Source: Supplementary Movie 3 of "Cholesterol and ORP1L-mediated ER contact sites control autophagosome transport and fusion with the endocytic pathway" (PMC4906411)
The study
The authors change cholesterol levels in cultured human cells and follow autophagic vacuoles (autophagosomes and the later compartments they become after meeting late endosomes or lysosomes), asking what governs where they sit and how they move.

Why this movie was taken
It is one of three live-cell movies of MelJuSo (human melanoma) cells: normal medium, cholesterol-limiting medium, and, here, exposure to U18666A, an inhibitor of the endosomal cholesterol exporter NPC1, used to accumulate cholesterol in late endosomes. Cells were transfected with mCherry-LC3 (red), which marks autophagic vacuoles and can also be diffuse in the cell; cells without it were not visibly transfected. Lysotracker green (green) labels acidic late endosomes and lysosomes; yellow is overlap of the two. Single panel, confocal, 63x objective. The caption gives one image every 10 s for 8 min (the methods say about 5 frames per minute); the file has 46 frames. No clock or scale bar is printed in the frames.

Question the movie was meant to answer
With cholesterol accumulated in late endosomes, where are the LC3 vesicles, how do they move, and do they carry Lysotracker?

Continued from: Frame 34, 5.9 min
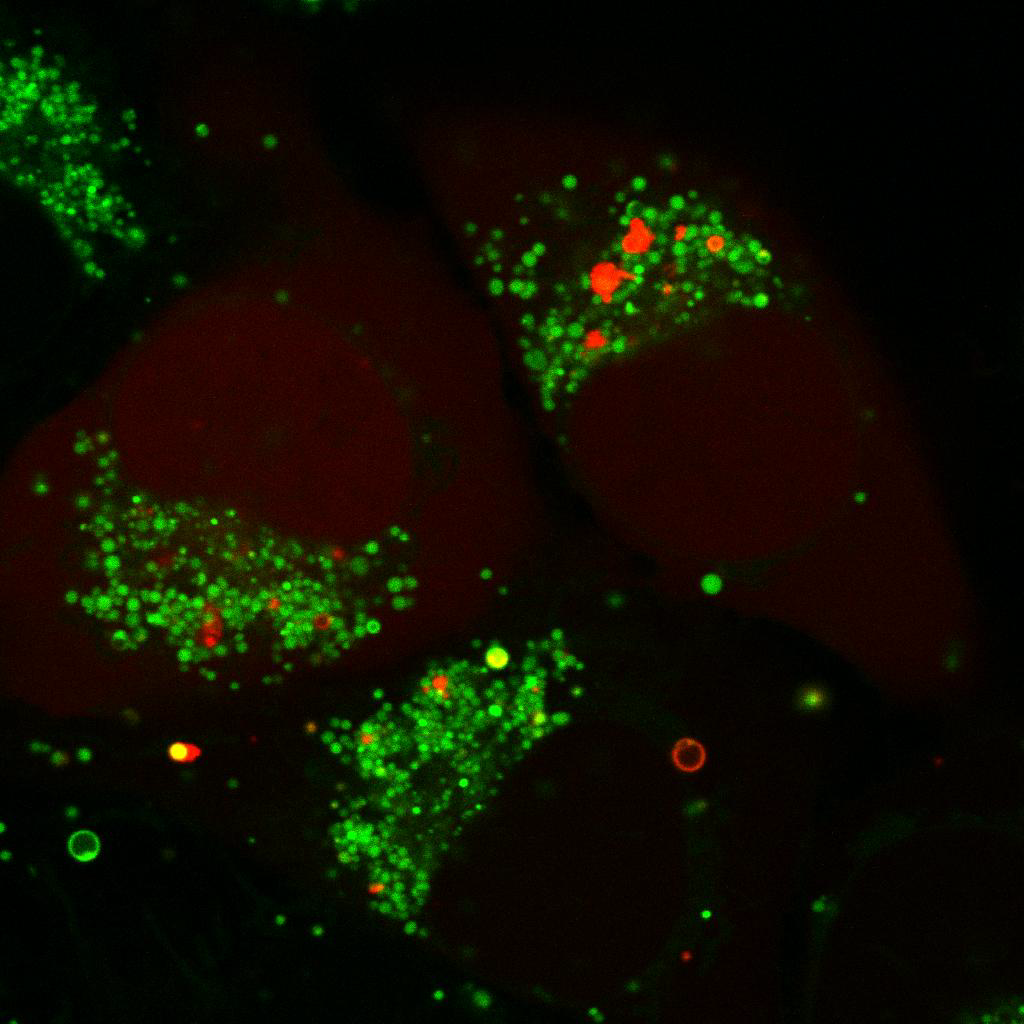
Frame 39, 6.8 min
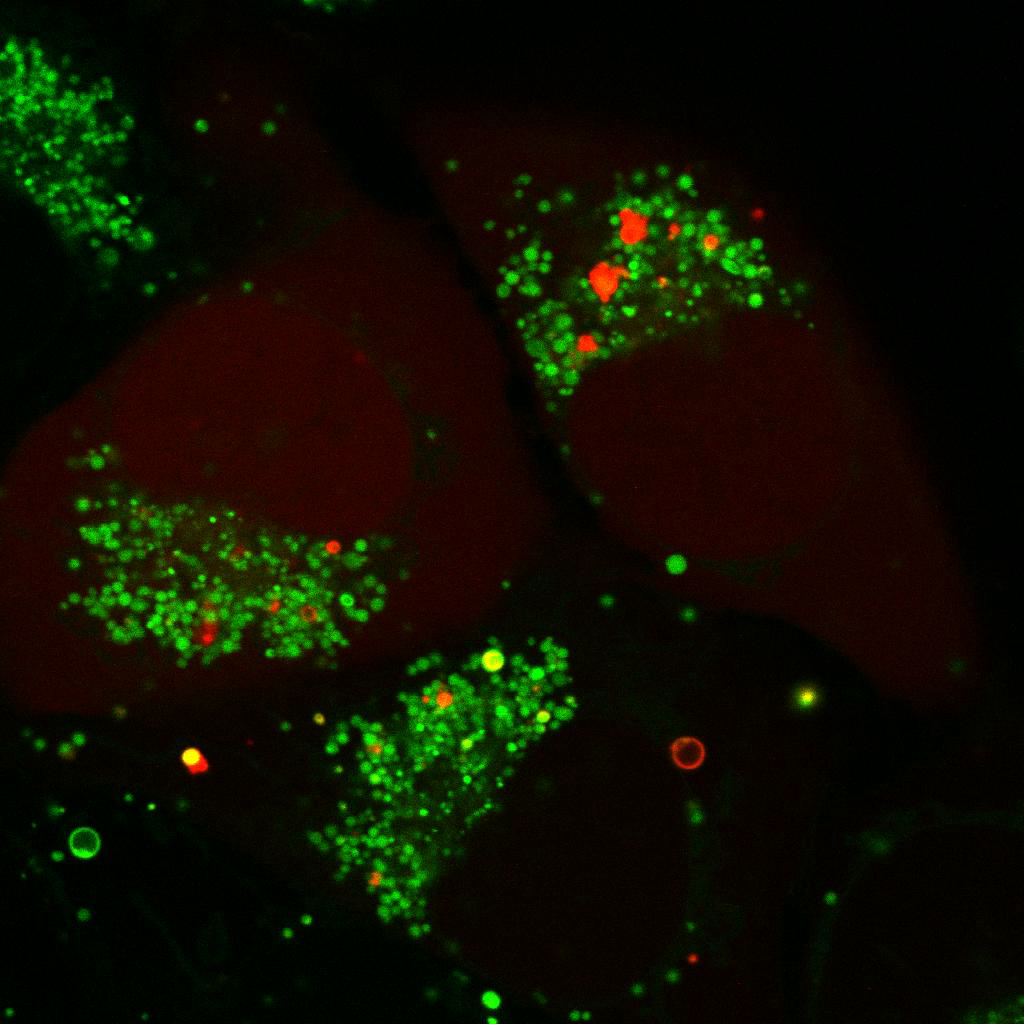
The punctum between the lower caps now looks clearly more acidic. Its Lysotracker signal steps up at about 6.2 min and stays up to 6.8 min while its LC3 is no brighter than before, even as a brighter acidic vesicle beside it at 6.6 min moves on. The two signals are now nearly equal, against about one to four early on. That favours fusion and acidification over a passing neighbour, although an unresolved partner remains possible.

Within the lowest cell's cap, a larger LC3 body with a short LC3 tail and a small double-positive spot, together since the start, turns over between 6.0 and 6.4 min: its tail ends up on the opposite side and the spot is hidden or moves beneath it. Its own Lysotracker level only returns to where it was earlier, so this looks like a linked assembly rotating rather than a fusion.

Meanwhile, the LC3 ring's lumen stays negative, and the rod, now a blunt body, resumes tilting around its acidic partner, still unmixed.

The cap's lower lobe bulges outward again at 6.8 min, so the retrieval I described was part of local fluctuation. In the upper right cell, an LC3 punctum reappears beyond the cap from 6.4 min, still Lysotracker-negative, supporting a focus change rather than inward capture.

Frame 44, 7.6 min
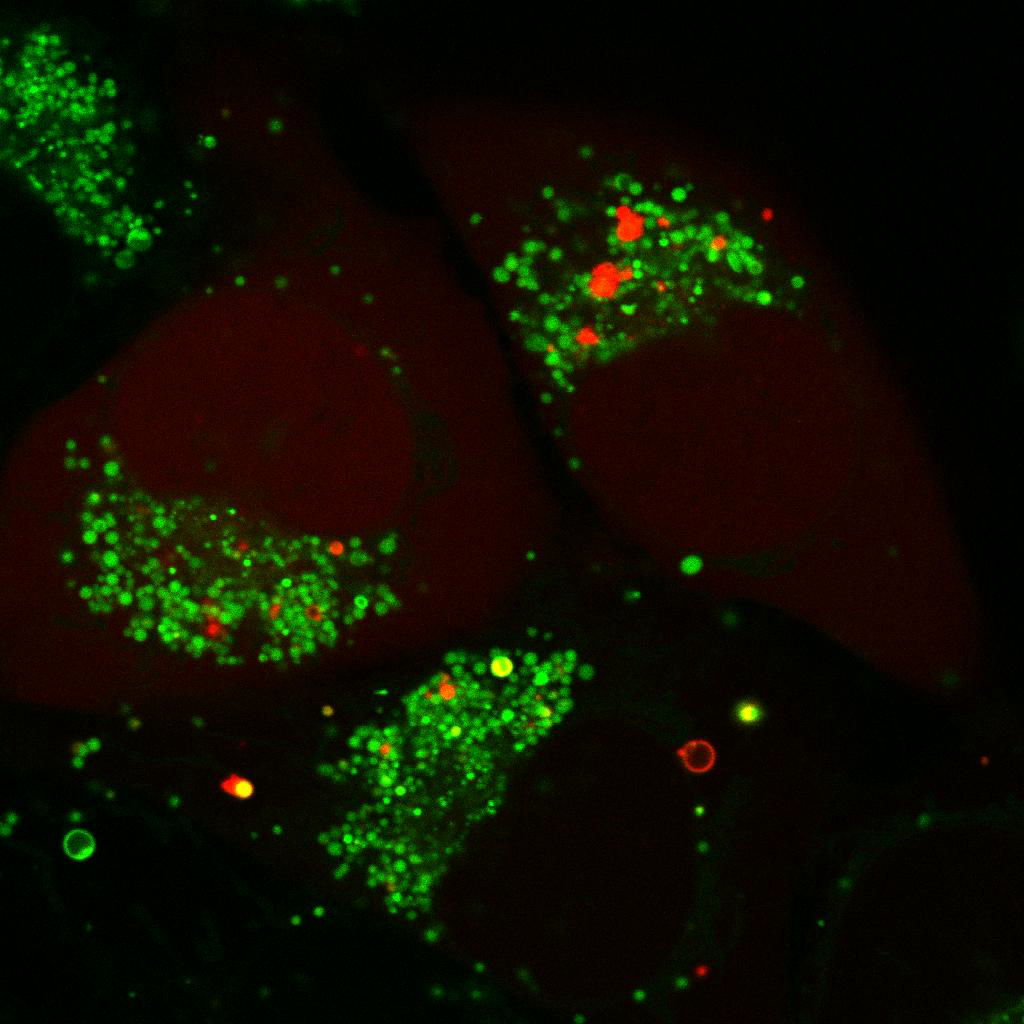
The lowest cell now pulls two LC3-bearing cargos inward, showing that peripheral vesicles can still engage transport late in the recording. The acidic vesicle with its attached LC3 body swivels, then moves quickly toward the cap in the last 10 s. The acidic partner leads and the LC3 body trails, as expected if motors, probably dynein, grip the acidic partner and tow the other by a tether. They remain visibly unmixed. On the far side of the nucleus, the acidic LC3 vesicle that travelled outward and then stayed parked for nearly five minutes comes back toward the LC3 ring, in steps at about 6.9 and 7.6 min and back into focus. An outward run therefore need not be final.

The ring's LC3-positive knob, present from the start and shifting around its rim, stands out again from about 7.1 min; it could be a tubule, bud or docked vesicle. The lumen remains Lysotracker-negative. The punctum between the lower caps keeps its mixed signal, strengthening the case for fusion. A short file of acidic vesicles reaches out from the cap's lower lobe at 6.9–7.1 min and is drawn back or breaks up by 7.3 min.

The caps persist: under cholesterol loading, most LC3 structures stay clustered and locally mobile, but neither clustering nor contact guarantees acidification. This movie alone cannot assign those behaviours to cholesterol.

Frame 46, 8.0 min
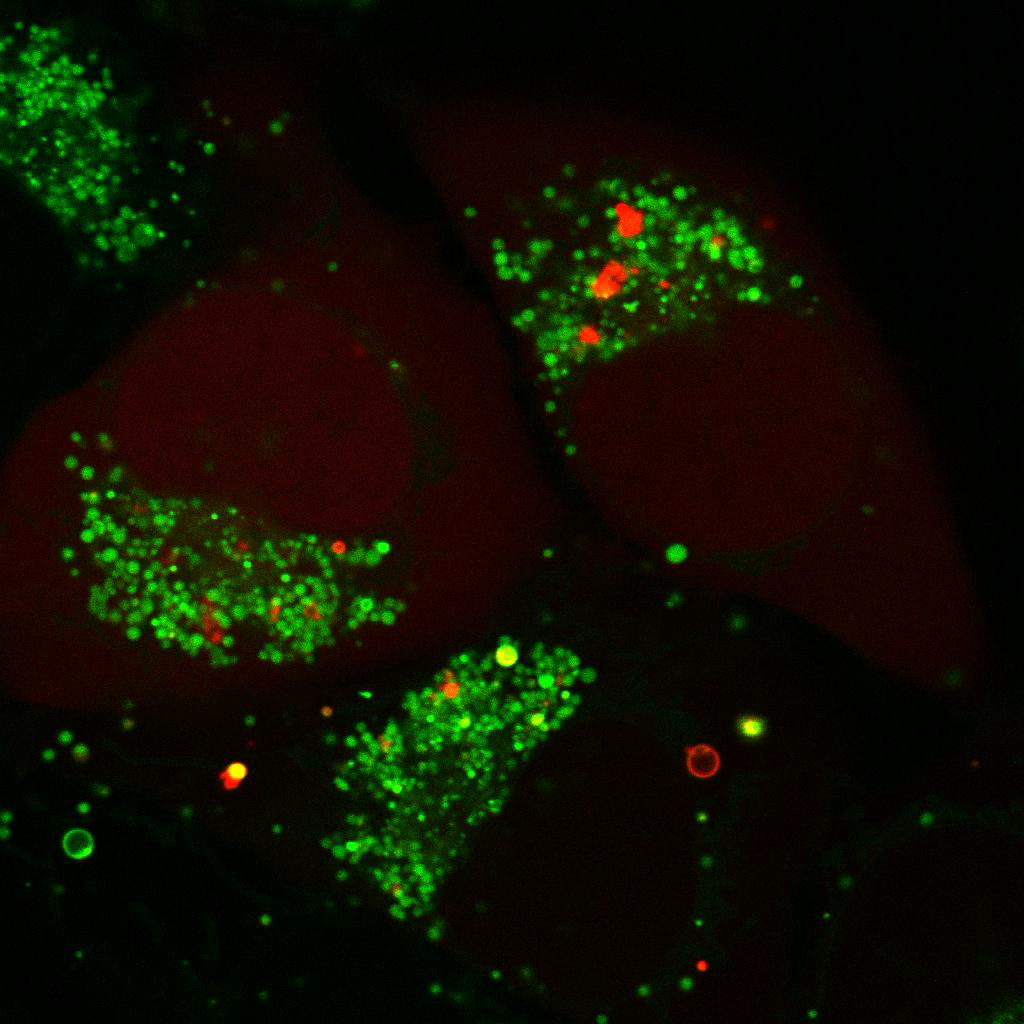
The inward pull seen at 7.6 min does not persist. The acidic vesicle and its attached LC3 body swivel, the body passing to the other side, but make no further net progress toward the lowest cell's cap. Across the nucleus, the acidic LC3 vesicle moves away from the LC3 ring by 7.8 min and back by 8.0 min. Both cargos remain mobile without sustained inward transport, which fits short, competing motor runs or a loose tether, so I made too much of the earlier inward step.

The attached LC3 body stays unmixed, and the ring's lumen remains Lysotracker-negative as its knob becomes less distinct. The stalled punctum between the lower caps loses about a third of its Lysotracker while its LC3 holds. That may be a change in acidity or in how the vesicle sits in the plane, but it remains far more acidic, relative to LC3, than when first followed, so the gain is only partly reversed. Beyond the upper right cell's cap, the LC3 punctum dims, probably leaving focus.

The caps hold to the end, with local rearrangement, retaining most LC3 structures; some carry Lysotracker, but many remain visibly unacidified.

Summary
Late endosomes and lysosomes in these cells move by competing dynein and kinesin and supply acid to autophagosomes that fuse with them. U18666A blocks cholesterol export through NPC1; earlier work suggests this favours dynein. The caps of acidic vesicles beside the nuclei were present at 0.0 min and persisted to 8.0 min, holding most LC3 structures, with constant local rearrangement. Outside the lowest cell's cap, LC3 vesicles went both ways: one acidic LC3 vesicle ran outward by 2.0 min, stayed parked, and came partly back from 6.9 min; another double-positive vesicle shuttled, then ran into the cap by 2.5 min; an LC3 vesicle crept along the nucleus into the cap by about 2.3 min. An LC3 body attached to a double-positive vesicle swivelled and stepped inward only near 7.6 min. No fusion was resolved, but two LC3 structures gained Lysotracker: a round body in the upper right cell's cap, about twofold between 0.9 and 1.6 min, and a punctum between the lower caps, about fourfold relative to LC3 by 6.8 min, partly reversed by 8.0 min. The LC3 ring and the upper right cell's two largest bodies never visibly did.

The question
Largely answered for this movie. Position: most LC3 vesicles lie within the perinuclear acidic caps in the three well-seen transfected cells, from 0.0 to 8.0 min, with a minority outside. Movement: mostly local jostling, plus occasional runs in both directions; at 10 s intervals in one plane, fast runs and focus changes are hard to separate. Lysotracker: mixed, with crowding limiting scores inside the caps.

The companion movies sharpen this. In normal medium the acidic vesicles also form perinuclear caps, whereas under cholesterol limitation acidic LC3 vesicles also collect at the cell tips. So clustering here differs from the cholesterol-limited cells but not obviously from normal ones. Local rearrangement of acidic vesicles is similar in all three. What stands out is content: only about 40% of the bright LC3 area carries substantial Lysotracker here, against roughly 85–95% in both companions. That fits reports that U18666A reduces autophagosome–lysosome fusion without changing lysosomal pH in another cell type [PMC9701069]. With one movie of a few cells per condition, and imaging settings unknown, this is a strong hint, not proof.

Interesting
The LC3 ring keeps a Lysotracker-free lumen for 8 min and has a knob on its rim from the start. It may be an unfused autophagosome, or a swollen endosome whose single membrane acquired LC3, as some lysosome-stressing drugs such as chloroquine and monensin induce [PMC10791558]. Persistence is certain; identity is a guess. Electron microscopy, and loss of FIP200 versus the ATG16L1 K490A mutation, would separate these.

The LC3 body and its double-positive neighbour stay together from 1.2 to 8.0 min without visible mixing. I am fairly confident they are linked. This could be tethering with stalled fusion, or a tubule from one organelle. Faster 3D imaging, with HOPS or syntaxin 17 depletion, could test this.

The upper right cell's round LC3 body fills with Lysotracker soon after touching a bright acidic vesicle and keeps it, while larger LC3 bodies nearby do not. Fusion is likely but unseen; a dual pH-sensitive LC3 reporter in 3D would show whether its lumen truly acidified.

